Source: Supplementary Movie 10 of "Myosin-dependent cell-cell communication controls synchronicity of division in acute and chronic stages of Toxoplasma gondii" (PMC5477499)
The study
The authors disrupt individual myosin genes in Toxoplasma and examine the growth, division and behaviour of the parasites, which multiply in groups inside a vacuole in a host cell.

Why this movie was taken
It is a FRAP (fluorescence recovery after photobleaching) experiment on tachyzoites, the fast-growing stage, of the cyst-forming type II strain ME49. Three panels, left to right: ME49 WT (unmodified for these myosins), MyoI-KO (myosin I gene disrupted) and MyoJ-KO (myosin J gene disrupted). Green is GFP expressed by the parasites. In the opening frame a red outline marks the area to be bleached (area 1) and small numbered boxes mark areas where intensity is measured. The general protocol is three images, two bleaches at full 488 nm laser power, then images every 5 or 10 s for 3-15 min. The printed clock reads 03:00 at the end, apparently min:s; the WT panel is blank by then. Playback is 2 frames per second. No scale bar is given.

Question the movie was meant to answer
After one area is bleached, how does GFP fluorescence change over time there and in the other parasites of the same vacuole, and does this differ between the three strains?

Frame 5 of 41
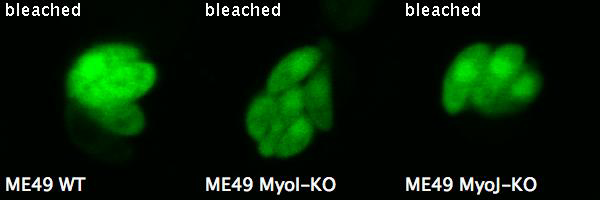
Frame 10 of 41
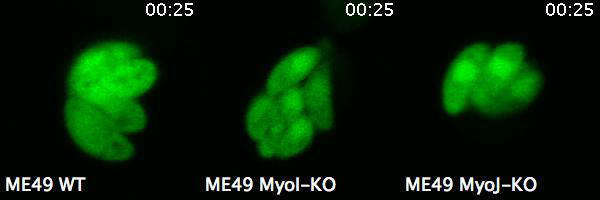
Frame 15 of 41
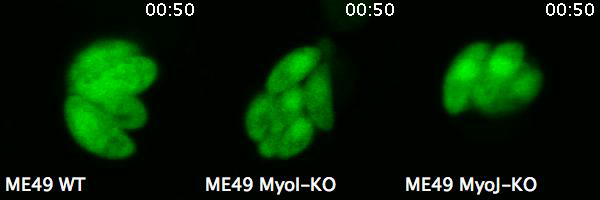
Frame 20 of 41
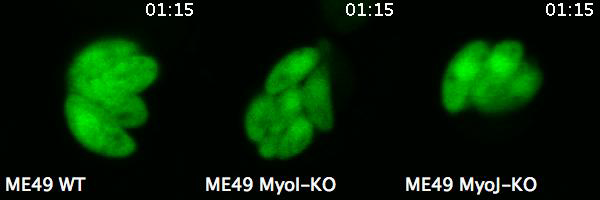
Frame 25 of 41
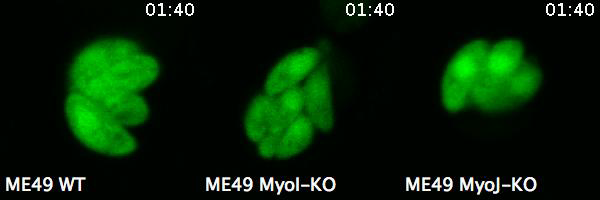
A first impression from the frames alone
The WT neighbour next to the target behaves like a non-participant in the GFP exchange. Seen: the adjoining parasite loses about half its signal at the bleach. It then stays almost level while the target refills and the upper sisters lose about a quarter. It never rises to match either of them. Inference: a well-connected cell that starts below the donors should gain GFP, unless inflow from the donors happens to match outflow to the target. A flat, dimmed neighbour is also what the MyoI-KO vacuole shows, where it was read as an isolated cell hit by stray bleaching light. The WT vacuole may therefore contain a connected set (upper sisters and target) plus one poorly connected parasite, so that touching cells need not be the coupled ones. The alternatives are a pass-through cell near steady state, or a cell only partly in the focal plane, which would always look dimmer; its lower pre-bleach signal supports the focus reading.

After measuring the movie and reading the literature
Flat neighbour beside a bleached parasite is ambiguous
In one vacuole of linked Toxoplasma parasites, the cell beside the bleached one stays almost level and ends near, but slightly below, its sisters' relative brightness, and this single recording cannot tell whether it is well connected, weakly connected or cut off.

Toxoplasma parasites in one vacuole share cytoplasm, so GFP flows into a bleached sister. The first reader noticed that, in the ME49 wild-type vacuole, the cell beside the target loses half its signal and then stays level, and suggested poor connection. This is one cell in one vacuole; bleaching it alone, which would decide, was not done.

The flat trace is real. After registration the neighbour drops to 0.46 of its pre-bleach level, reads 0.55 five seconds later, stays near 0.56 for over a minute and ends at 0.595±0.017. The early rise cannot be credited to exchange, because 5 of 5 MyoI-KO cells jump 11-18% between the same frames, although wild-type upper sisters rise only about 5%.

The claim that it never matches the others is only partly right. In absolute brightness 5 of 5 upper ROIs end brighter, and so does the target body, but the target tip ends equal. The target body and the brightest upper cells were saturated beforehand. Using unsaturated regions, donors end at 0.638±0.036 and the target tip at 0.655, so the gap shrinks to 0.04-0.06. The neighbour started close to the common level and had at most about 0.1 to gain. That makes flatness weak evidence for disconnection.

It is not evidence of good connection either. In a type I 16-cell rosette, pixels starting near the plateau stay flat, but pixels with the neighbour's deficit close it within about 45 s. The neighbour gains only about 0.02 in a minute and then lags donors by about 0.1. A constant fits it better than an equal-permeability model with plateau 0.65 or 0.60. Its late gain of 7±2.5% barely exceeds the drift of five MyoI-KO cells, and unregistered boxes and the published plot give a level or falling trace.

I put near-equilibrium connection at about 45%, weak coupling 30%, isolation 15%, focus or overlap alone 10%. The cause of the side-bleach is inferred: stray light suffices, since an unconnected MyoI-KO neighbour also dims, but drainage during the bleach is possible.

The source paper plots this cell as area 2 of Supplementary Fig. 7d without comment, and reports unequal connection in large vacuoles, after cytochalasin D and in early bradyzoites. PMC6147133 found single-donor recovery in about 10% of wild-type vacuoles and none in nearly 30%. What remains new is one possible slow cell, untested.

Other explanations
(1) Weakly coupled neighbour, about 30%. FOR: the lag of about 0.1 near 60 s; slow drift of +0.019 per min; deficit-matched Movie 2 bins recover faster. AGAINST: donor fractions come only from unsaturated, partly edge pixels (1,276 of 3,341), and the slow trend changes sign with ROI handling.
(2) Disconnected neighbour hit by stray light, about 15%. FOR: a constant is the best simple fit; +7±2.5% is barely outside 5 MyoI-KO cells (-5.2 to +5.5%; cell 3 is +3.6%). AGAINST: it would have to land near the common plateau by chance.
(3) Focus, overlap or shape change hiding the true trend, about 10% as sole cause, a likely contributor. FOR: no z-stack, about 8 px drift, lobe area 859 to 804 px, tip and lower edge moving in opposite directions. AGAINST: its pre-bleach level equals unsaturated upper regions.

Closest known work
Nearest: PMC6147133 (opened), FRAP with per-parasite traces; of at least 30 wild-type vacuoles nearly 60% had distributed, 10% single-donor and nearly 30% no recovery. Same: wild-type vacuoles in which only some sisters exchange. Differs: judged by which cells supply the bleached one, not from a side-bleached neighbour.
PMC6785269 (opened), CAP mutant: sequential bleaching plus FIB-SEM; only close pairs exchange rapidly though all are joined by tubules.
PMC6372287 (opened), FRM3-KO: no, slow or partial recovery.
PMC5375643 (opened): wild-type recovery in about 30 s, actin-dependent.
PMC5477499: source paper, opened.
Left as new: only the possibility that one side-bleached cell in one ME49 tachyzoite vacuole is slow to exchange, which is untested.

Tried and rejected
Raw comparison with target body and upper-left cell: both saturated before bleaching. Treating the f5-f6 rise as refilling: 5 of 5 MyoI-KO cells also jump. My first submission used the flat Movie 2 bins as support; the deficit-matched bins in the same output rise, so that claim is withdrawn. First KO ROIs were off the cells (redone). MyoJ-KO area 2 and 'mid' fell by 37% and 10%, against the published flat #2 trace; probably placement or movement, not used. First ellipse extraction failed, replaced in a check. A free exponential fit to the neighbour did not converge. Movie 9 panel 1 neighbour with hand-drawn moving ROI: body 145 to 134, tip 69 to about 101 to 66, inconsistent. A search on germline cysts gave nothing close.

